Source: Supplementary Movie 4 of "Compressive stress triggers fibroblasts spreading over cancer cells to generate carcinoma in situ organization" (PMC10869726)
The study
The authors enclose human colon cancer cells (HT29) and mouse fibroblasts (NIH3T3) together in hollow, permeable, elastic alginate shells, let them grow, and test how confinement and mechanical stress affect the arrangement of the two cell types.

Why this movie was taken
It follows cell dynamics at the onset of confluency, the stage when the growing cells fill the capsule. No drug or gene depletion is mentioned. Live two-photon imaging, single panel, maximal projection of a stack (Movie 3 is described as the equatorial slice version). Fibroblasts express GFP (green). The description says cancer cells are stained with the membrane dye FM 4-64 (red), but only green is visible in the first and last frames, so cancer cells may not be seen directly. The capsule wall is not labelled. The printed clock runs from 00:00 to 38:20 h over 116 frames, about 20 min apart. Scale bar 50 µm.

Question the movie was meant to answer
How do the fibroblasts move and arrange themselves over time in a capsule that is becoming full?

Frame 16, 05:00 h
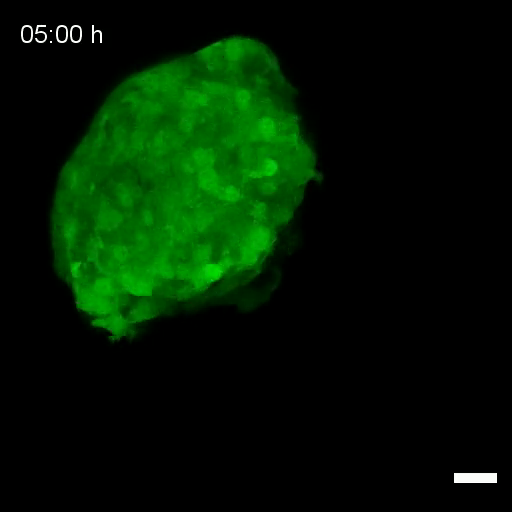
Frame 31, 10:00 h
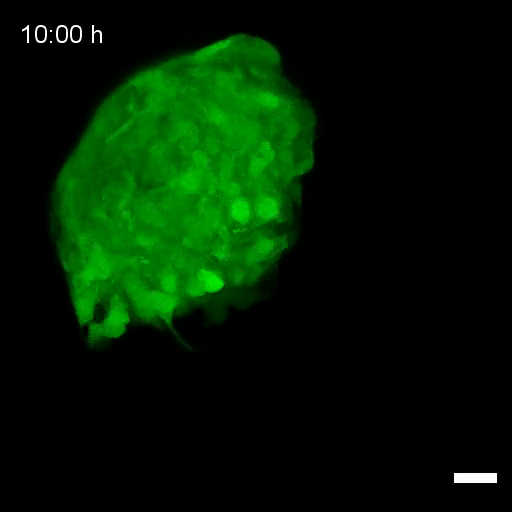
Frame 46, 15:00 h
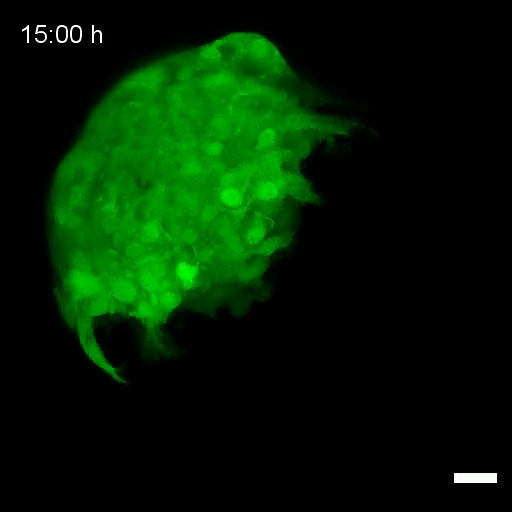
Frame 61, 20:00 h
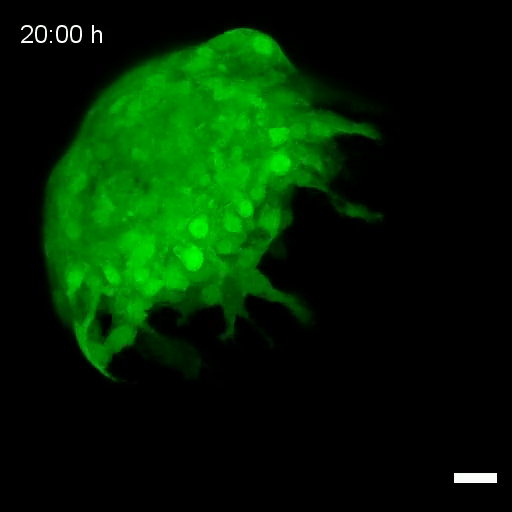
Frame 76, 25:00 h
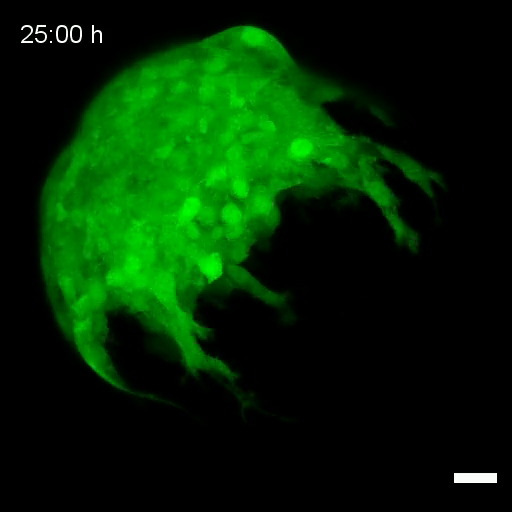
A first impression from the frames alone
Long-range extension starts at both ends of the fibroblast mass at about the same time. Seen: at 10:40 the upper flank has no strands. By 12:00 faint streaks leave the upper flank while a long thin process leaves the lower rim, and both lengthen by 15:00. The two sites are hundreds of µm apart. Only the lower margin had an earlier long process, from about 09:20. Inference: near-synchronous onset suggests a cue shared by the whole aggregate, such as closing of the last slack, a soluble factor, oxygen loss or a stress threshold, rather than independent local searching. Chance coincidence of two fronts in one capsule remains possible.

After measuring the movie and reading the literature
Fibroblast strands start at several sites, loosely timed
As the capsule fills, fibroblasts send strands over the tumour cells from six measured parts of their edge over about seven hours; the two far-apart parts that seemed to start together are a selected pair, and the paper already shows spreading from both ends.

What causes the strands was not tested here: pressure and oxygen were not measured and the wall is unlabelled. The near-synchrony test came out against the claim in 2 of 2 movies, of which only 1 is an independent capsule.

Fibroblasts begin as a compact cap beside the cancer cells, then creep between cancer cells and wall as strands. The question is whether strands at opposite ends start together, and whether that reveals a shared cue.

The strands are real. The upper flank is smooth at 10:00-11:00, faintly streaked at 11:20 and clear at 12:00, when a thin process is also clear on the lower rim. The sites are about 400 um apart in projection. Near-duplicate frames every 29 frames make the clock nominal, but none lies in the interval.

Synchrony is weak. In all six margin sectors measured, lasting advances above 30 um start at 09:00, 10:20, 12:00, 14:00, 15:20 and 16:00. The chosen pair differs by 1.0 to 2.3 h for advances of 30-50 um, more for smaller ones, because the lower rim made early bursts that failed. The lower rim leads at all ten settings, although by eye both are clear at 12:00. Six random starts within six hours nearly always give some pair within 40 minutes; a pair named beforehand falls within an hour 30% of the time.

In the equatorial slice of the same specimen, the lower end leads in 10 of 12 settings, by 4-12 h; one setting reverses the order and one never reaches the upper criterion. In a second capsule the lower end leads in 23 of 24 settings, by 2-7.5 h at low thresholds. Absolute times shift by many hours with threshold.

A shared cue is supported by the paper, not by this timing. Unconfined aggregates never envelop; spreading starts at 5 +/- 3 kPa in 79 capsules; blocking growth reduces it. Here diameter rises at 1.7-1.9 um/h without a step near 10-12 h. In Movie 1 the visible notches close about ten hours or more before lasting spread, against closing slack as immediate trigger. I infer slowly rising permissive pressure plus irregular local starting. Epithelial leader cells also arise stochastically along an edge, and capsule pressure may not equal the stress cells feel.

The paper already marks spreading at both ends with two arrowheads in Fig. 5a and shows this specimen in Fig. 2a; Fig. 3f shows onset without timing. What is left is a stagger between fronts, seen in two capsules and sensitive to method. The finding is mostly ordinary.

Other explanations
1. Sharp trigger starting both ends together: about 0.1. FOR: both clear by eye at 12:00. AGAINST: 7 h between sectors, no growth step, ends 4-12 h apart in Movie 3 and 2-7.5 h in Movie 1 at low thresholds.
2. Closing of the last slack as immediate trigger: about 0.07. AGAINST: in Movie 1 (1 of 1 capsule where junctions are visible) notches look closed by about 12-15 h, judged by eye, but lasting spread starts at 24-34 h at threshold 10-20. FOR: in Movie 3 the lower notch shrinks first (1187 to about 450 um2 by about 9 h) and that end usually leads; the upper closes later.
3. Independent local searching with no shared cue: about 0.07. AGAINST: unconfined co-aggregates never enveloped in 15 days.
4. Oxygen loss or soluble factor: about 0.04, untested. Mitomycin C does not exclude it, since slower growth also lowers oxygen use (inference).
5. Focus, gain or splice artefact: below 0.03; strands persist, appear in Fig. 2a, and no splice is in frames 33-47.

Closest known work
Nearest: PMC10869726 (source, opened): same capsules; already reports two-ended early spreading, chains and a pressure requirement. Left as new: only the hour-scale stagger between fronts in one capsule, measured here in 2 capsules.
PMC6110746 (passages opened): epithelial leader cells arise stochastically along one wound edge, about 160 um apart. Same: several irregular fronts on one margin. Different: 2D epithelium, no capsule.
PMC8274916 (passages opened): model of the capsule method; capsule-derived pressure is not directly the stress on tumour cells. No fibroblasts.
PMC9577106 (not opened, abstract opening only): compression and unjamming in breast cancer monolayers.
Six searches found no paper timing separate fibroblast fronts under confinement.

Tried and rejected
First Movie 1 analysis locked onto the capsule wall and was discarded; replaced by maximum green in a fixed annulus and then run over 24 settings. It remains threshold-dependent because of out-of-focus light: gaps range from -2 h (upper first, threshold 25, 18 deg) to 26.5 h (threshold 40, 18 deg).
First Movie 3 edge tracker broke at the masked clock (spurious 231-234 deg). The repaired version corrected my first draft: I had put the lower equatorial onset at about 10-12 h and the lag at about 12 h or more; lasting lower advance is 15.3-23.3 h and upper mostly 24.3-33 h. A lower sliver at 11:20-11:40 retracts. One setting (threshold 20, 6 deg) gives upper 8.7 h before lower 15.3 h.
The protrusion detector picked up clock digits, ignored. No pressure estimate was attempted because the wall is not imaged.

